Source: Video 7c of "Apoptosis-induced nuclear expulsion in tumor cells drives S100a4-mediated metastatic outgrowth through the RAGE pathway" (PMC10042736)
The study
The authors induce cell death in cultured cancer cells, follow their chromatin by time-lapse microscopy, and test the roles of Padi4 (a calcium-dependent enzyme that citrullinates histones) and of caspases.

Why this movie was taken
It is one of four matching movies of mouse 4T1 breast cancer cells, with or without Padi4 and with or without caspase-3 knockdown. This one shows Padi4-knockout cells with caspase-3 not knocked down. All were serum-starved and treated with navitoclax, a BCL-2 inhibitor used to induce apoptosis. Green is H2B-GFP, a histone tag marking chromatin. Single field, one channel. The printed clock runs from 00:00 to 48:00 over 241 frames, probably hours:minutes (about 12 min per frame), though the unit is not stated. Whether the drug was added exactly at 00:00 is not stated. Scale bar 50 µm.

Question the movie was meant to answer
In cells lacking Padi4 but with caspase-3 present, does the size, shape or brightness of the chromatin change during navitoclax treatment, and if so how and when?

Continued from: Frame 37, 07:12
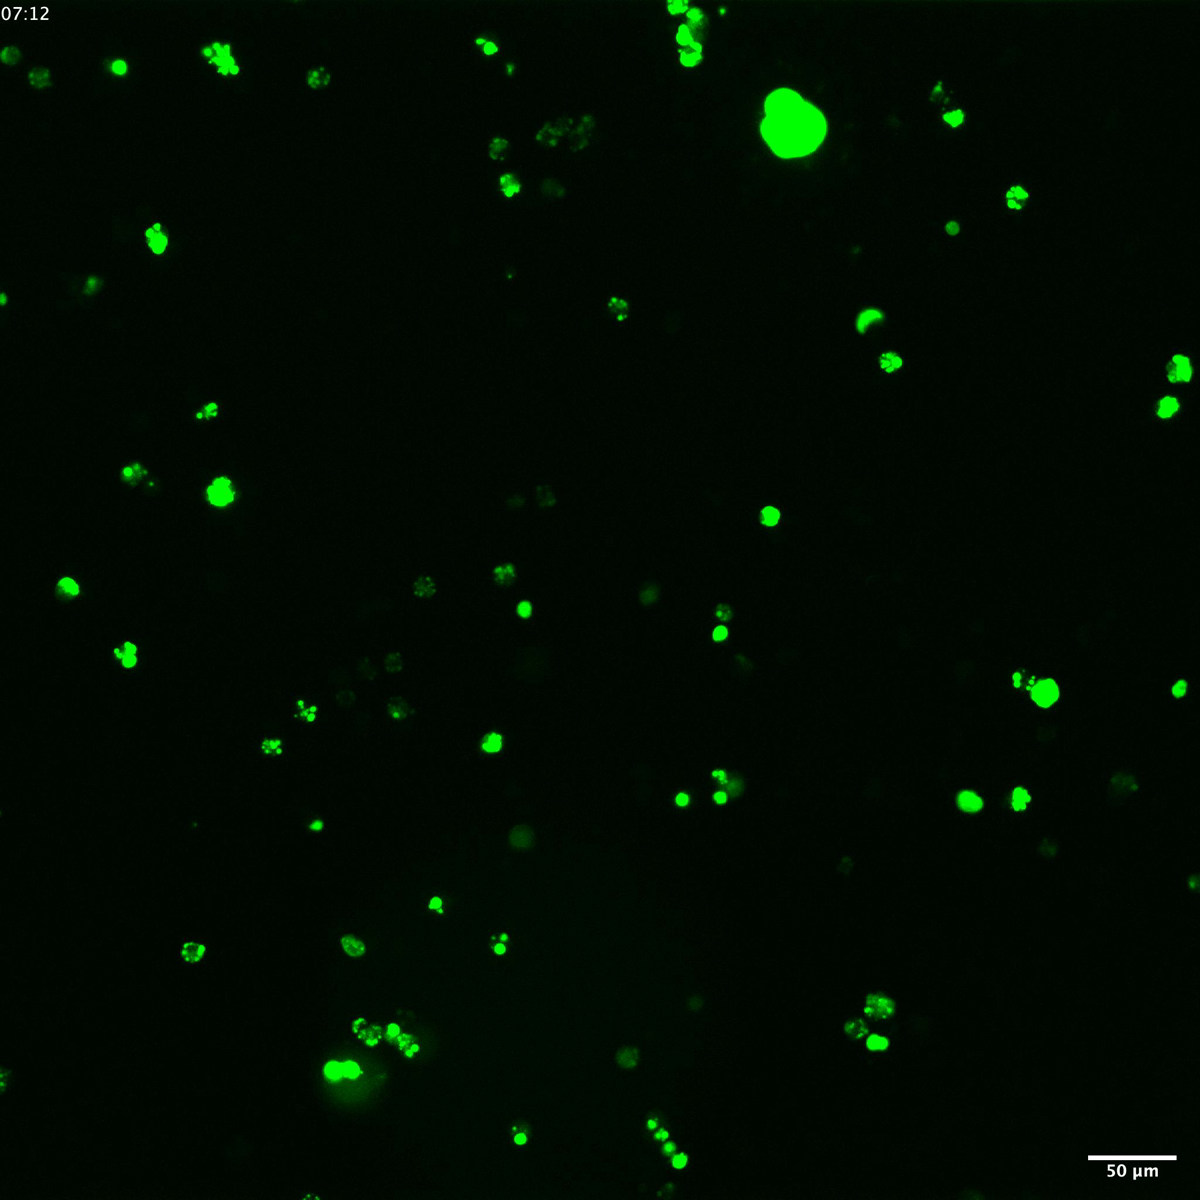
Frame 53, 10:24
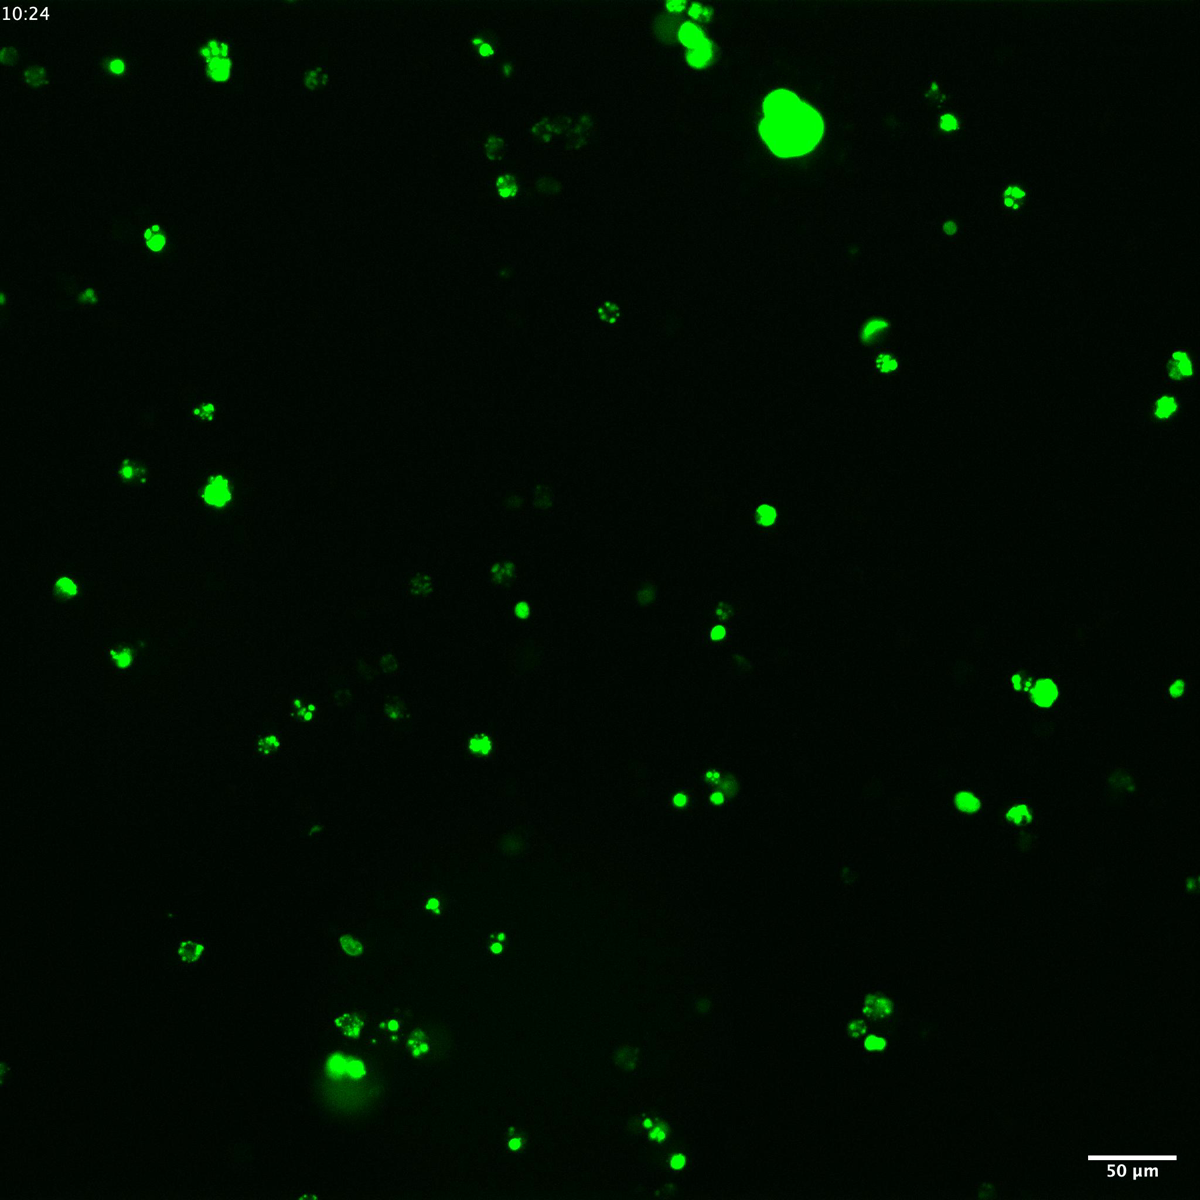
Most dead cells are now in a stable end state: their chromatin balls and bead clusters keep their size and brightness for over three hours, giving no general expansion without Padi4. The upper-right crescent swings around its cell, with a dim round outline visible at 07:48 and 08:12, then sharpens again by 09:24. Its chromatin therefore remains a cap in a turning, unfragmented cell.

The lower-left cell keeps its halo as a rounder body about 35 µm across, which favours signal held inside a ballooned cell over free leakage. Its paired chromatin bodies look softer and slightly broader from 08:48, possibly through early loosening or defocus.

At the upper edge, a second cell gains a halo. Its column of small lobes softens and broadens between 08:48 and 09:36, and a dim round body about 25 µm wide appears beside it at 09:24 and brightens through 10:24 while the lobes stay bright. The same column can be followed from frame to frame, so swelling or lifting of this cell, with release of H2B-GFP, explains it better than cells drifting in. A lobed nucleus at the lower right shifts and becomes horseshoe-shaped without enlarging.

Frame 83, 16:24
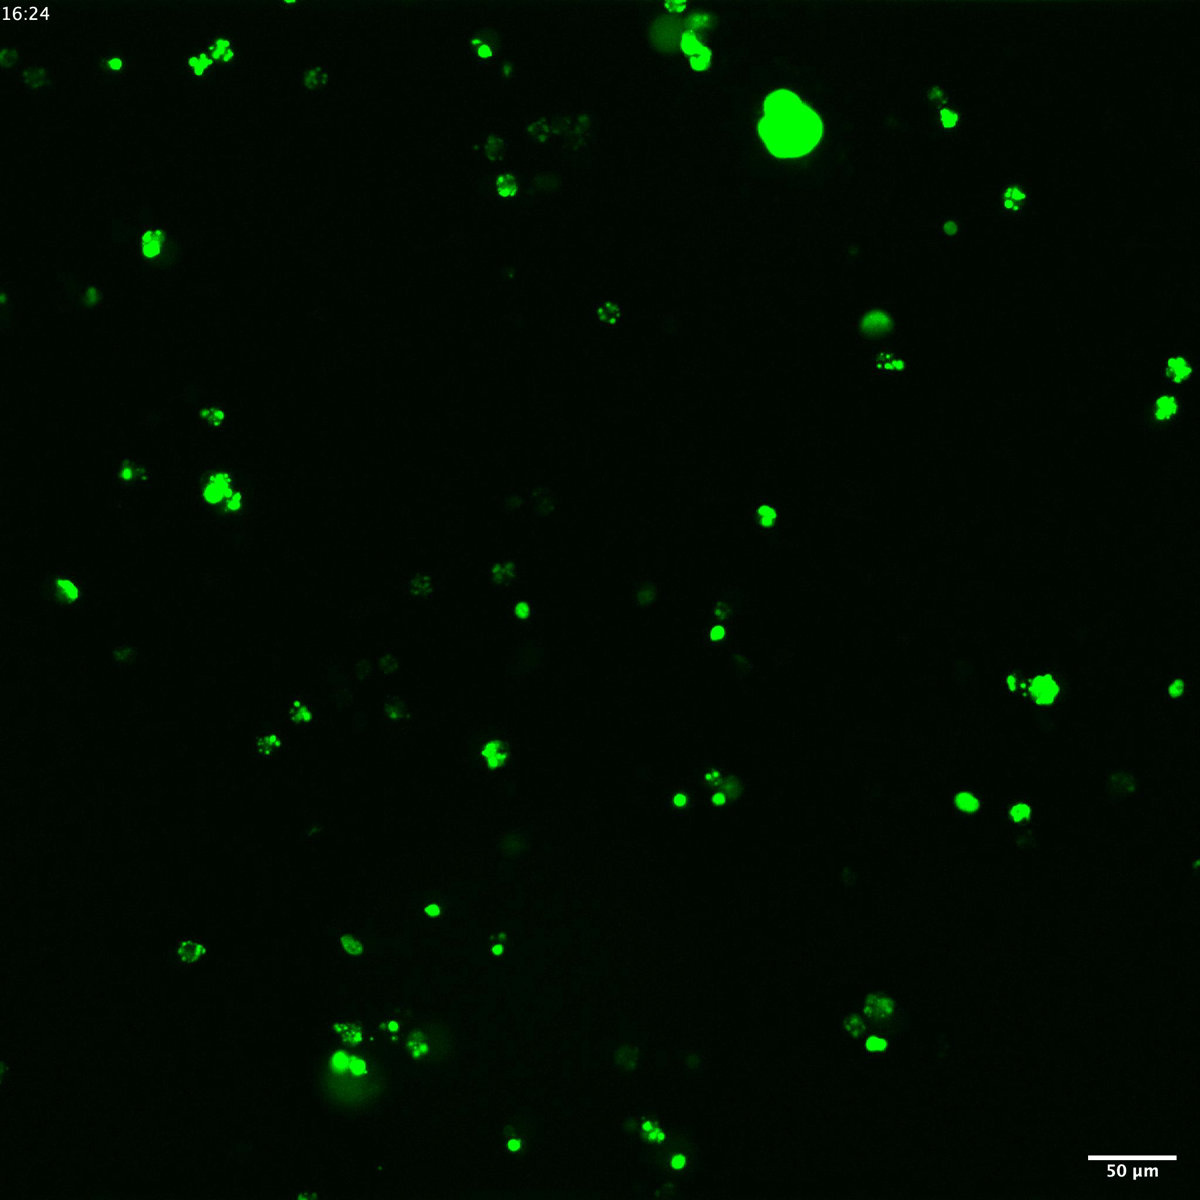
Most dead cells still hold their condensed chromatin at steady size for six more hours, so there is still no general expansion without Padi4. The clearest change is loss: a cell on the left with a bright body and small pieces is already dimming at 10:24, drops to about a quarter of that signal by 11:00, and leaves a faint smear by 12:24 that never recovers. It does not enlarge before fading. Membrane rupture with loss of chromatin or H2B-GFP is likely, though detachment out of focus would look similar.

Other cells leak more gently and keep their chromatin compact. At the upper edge the broadened bodies sharpen back into lobes by 11:24, while the dim sphere beside them persists, so the lobes' swelling was brief but the halo lasts. By 16:24 faint haloes have also begun beside a crescent on the left and a two-part body at the upper left.

Elsewhere, condensed packages separate. The large knobbly nucleus on the left has a rounded core with distinct side lobes by 16:24, and an upper-left cluster divides into two groups; late fragmentation, loosening or rotation could explain both. The upper-right crescent looks like a soft dome about 19 µm wide, but it also looked dim and rounded at 14:24 before returning as a crescent at 15:24, so a turning cap is more likely than decondensation.

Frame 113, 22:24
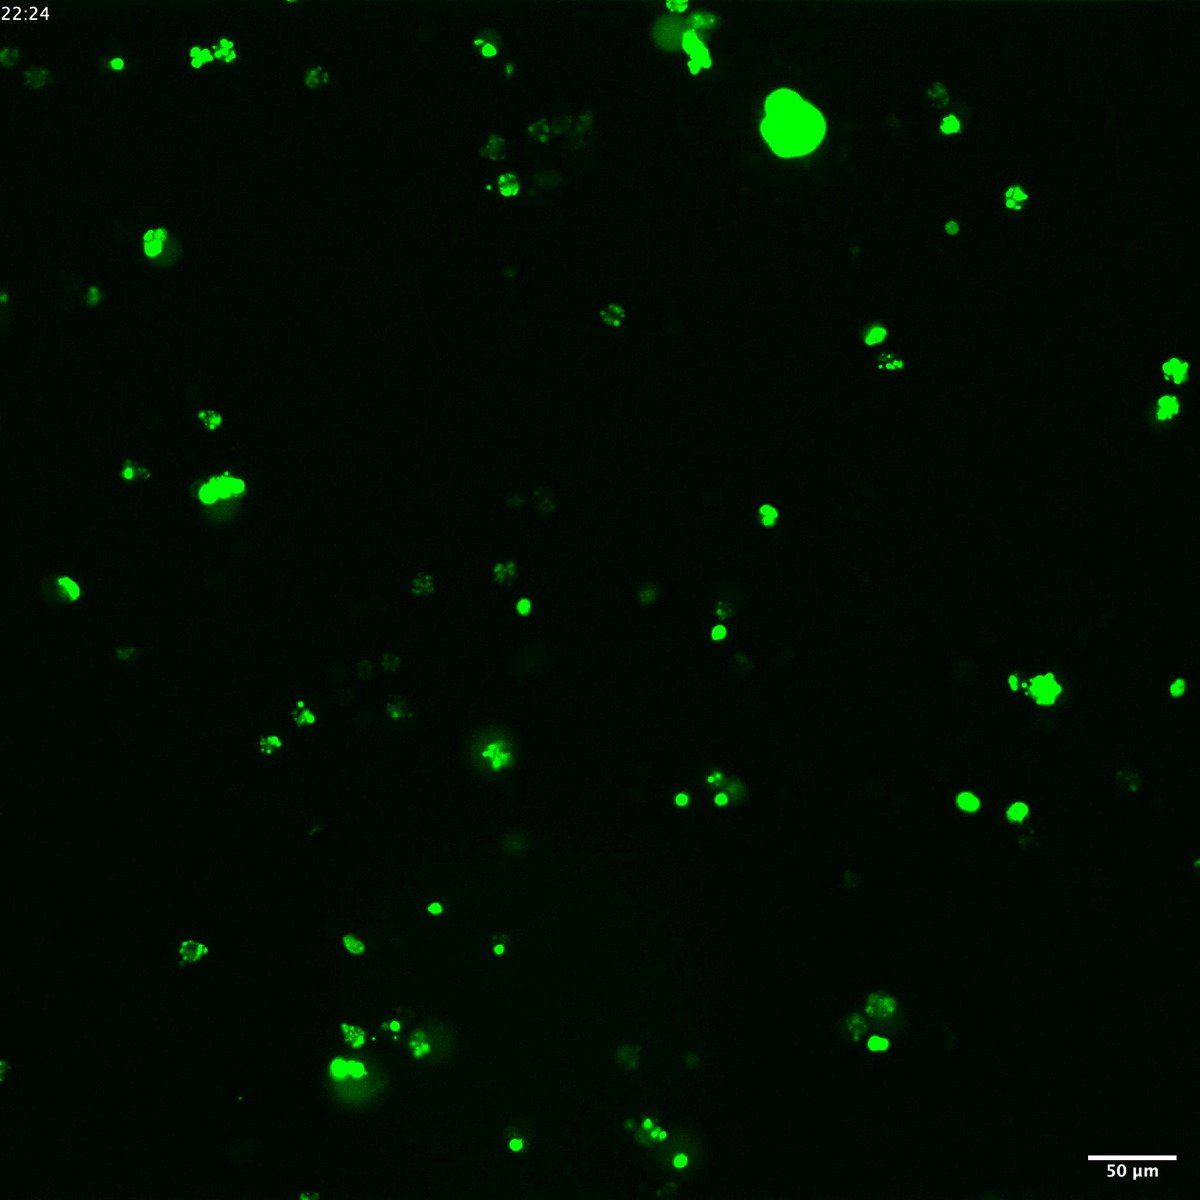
More dead cells now develop haloes while their chromatin stays condensed, which looks like late membrane failure or ballooning rather than chromatin expansion. The large left nucleus stretches into a row of lobes about 26 µm long by 17:24, and a dim haze appears beneath it in the same step, between 17:00 and 17:24. The lobed nucleus below the centre gains a rounded halo, about 27 to 30 µm wide, that brightens steadily from about 19:00, and a fainter one surrounds a compact body near the lower edge. In each, the bright pieces remain distinct inside the haze. H2B-GFP or cleaved chromatin probably leaks into a swollen cell, as in secondary necrosis, although out-of-focus light could contribute.

The upper-right dome shrinks within about two hours to a bright oval roughly 12 µm long. This confirms that its broad view was no lasting decondensation; a turning cap or further compaction explains it better. Most other chromatin bodies are unchanged, so general expansion without Padi4 is still absent at 22:24.

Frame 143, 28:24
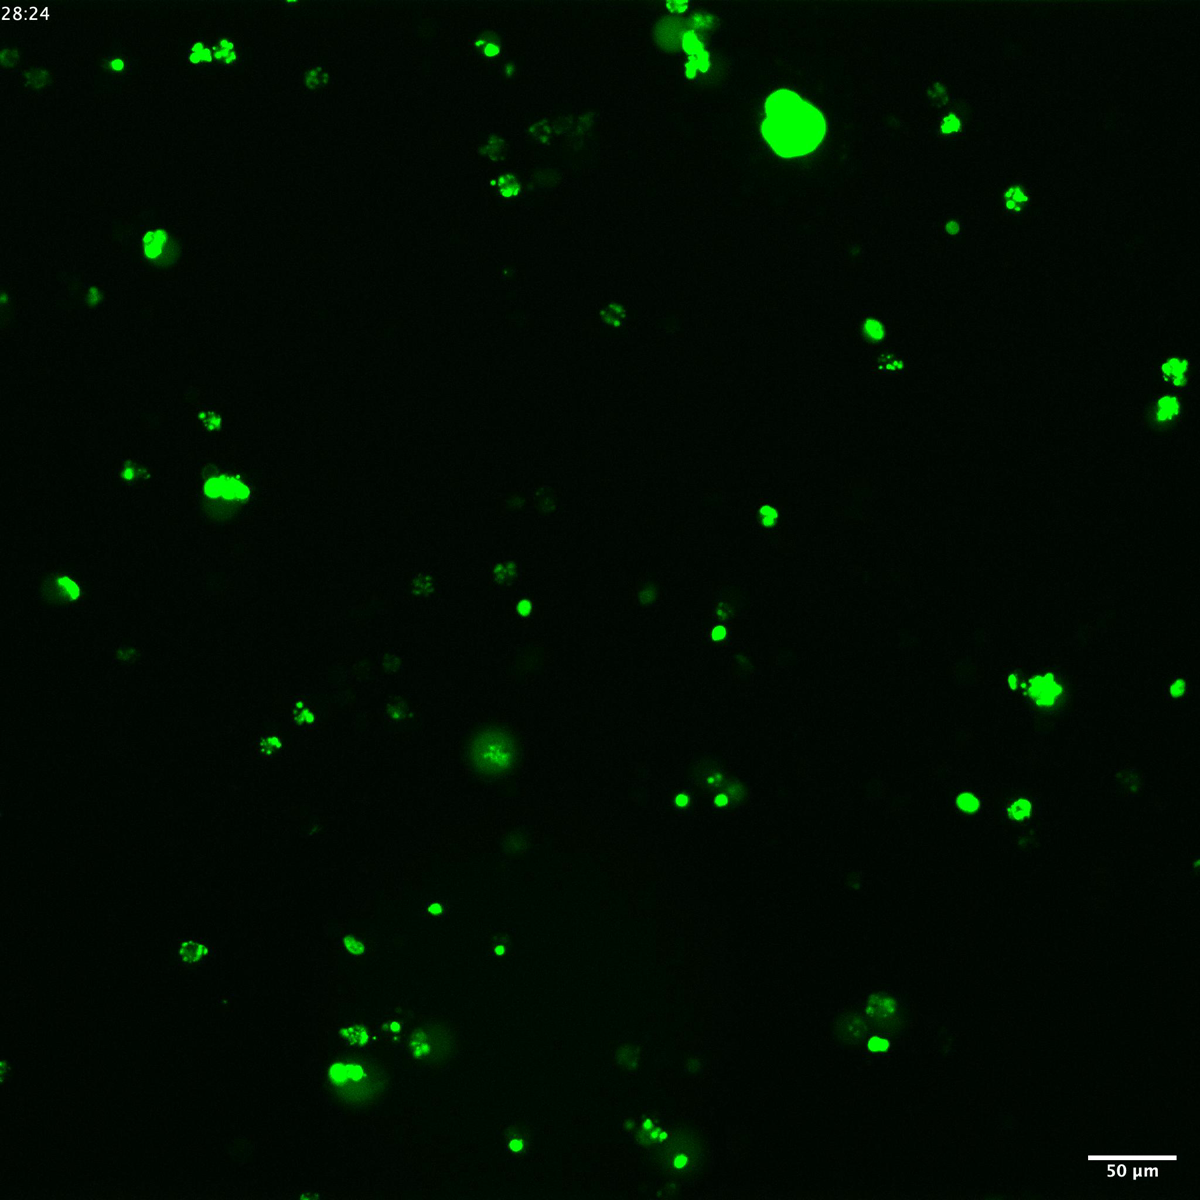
One cell now moves H2B-GFP from its condensed chromatin into the surrounding space, the clearest sign of chromatin loosening or dissolving without Padi4 since the central cell swelled and burst. In the haloed cell below the centre, the bright lobes fade from about 23:24 as the halo brightens, and by 26:24 a soft cloud about 30 µm wide surrounds faint grains. The cloud persists to 28:24 without widening beyond the earlier halo, as if an intact or resealed boundary holds it. Nucleases or proteases may be freeing histones or chromatin fragments as the cell balloons; local defocus is less likely because the grains stay resolved.

Fainter haloes also grow or appear around the compact body near the lower edge, the left crescent and two lower-right fragment clusters, whose bright chromatin persists, and a faint sphere begins to form around a small bead cluster below the centre. The upper-right oval broadens at 23:24 to 24:24, then becomes compact again, supporting a turning cap. One lower-right nucleus becomes ring-like with a beaded rim. Most others are unchanged, so expansion is not general.

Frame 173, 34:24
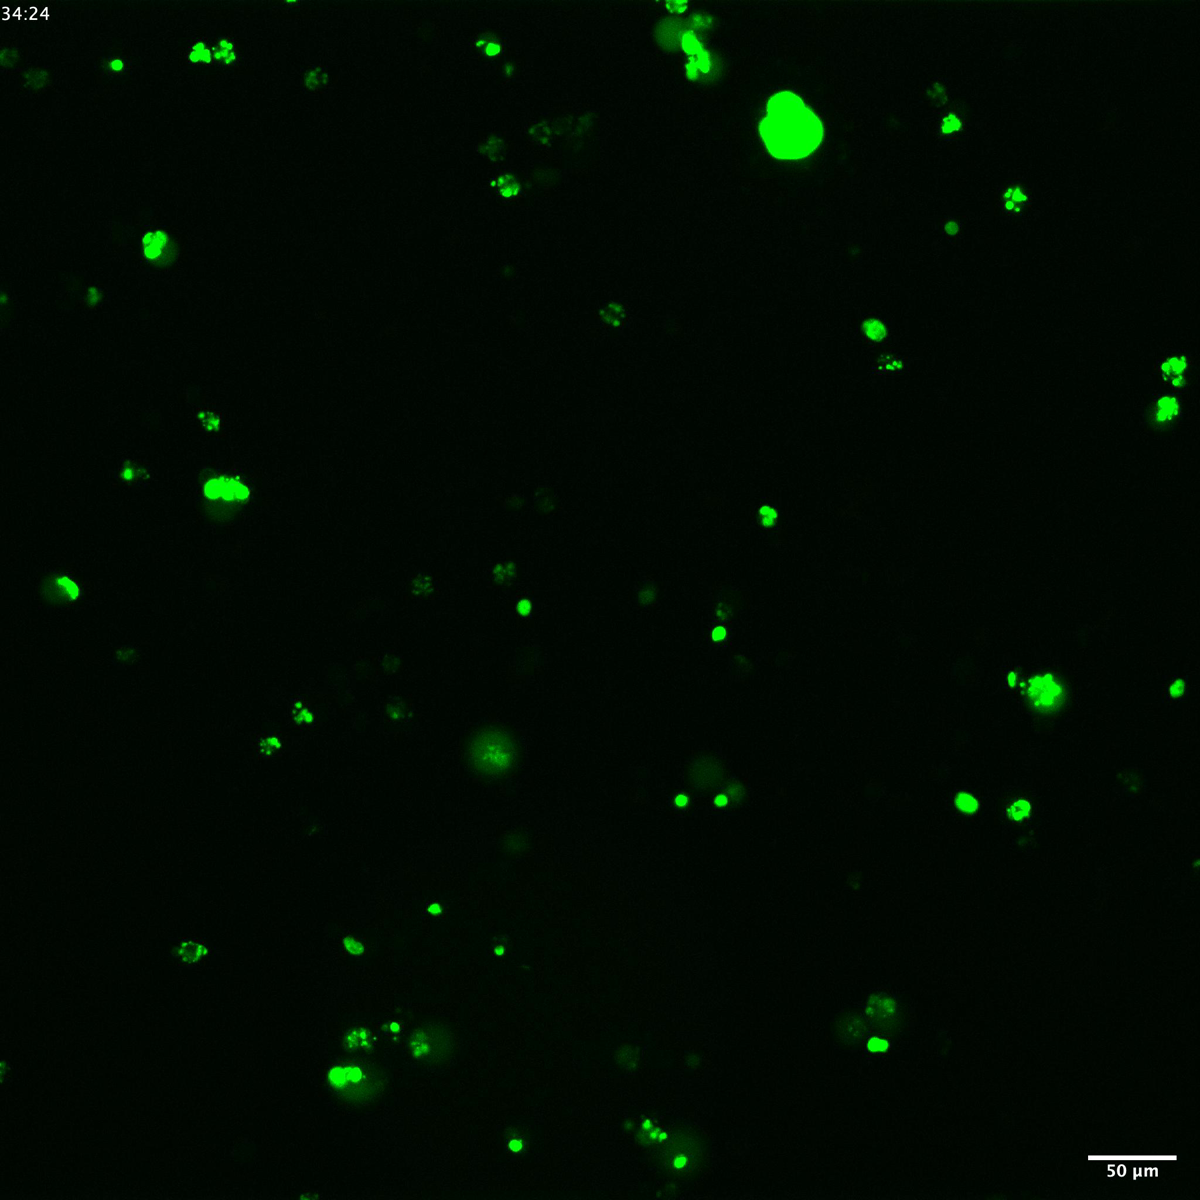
Slow breakdown of dead cells continues one at a time, while most chromatin stays condensed at steady size, so there is still no general expansion without Padi4. The whole field dims slightly in these hours, so only changes relative to neighbours count. A small cell above the pair of compact balls below the centre loses its bright beads one after another between about 28:48 and 31:24, while the faint sphere already around them brightens to a smooth body about 20 µm wide. Because the sphere gains signal as the beads lose it, the beads have probably dissolved into a ballooned cell; drifting out of focus explains this less well. The larger cloud nearby keeps its width for six more hours, which supports a closed boundary rather than ongoing spread.

The large knobbly nucleus at the right gains a haze on its lower side by 34:24, while its lobes remain bright, suggesting late leakage of H2B-GFP or cleaved chromatin. The upper-right capped nucleus keeps shifting and changing outline, ending rounder and mottled; its earlier reversals favour turning over early loosening. One lower-left cluster separates into distinct beads without swelling.

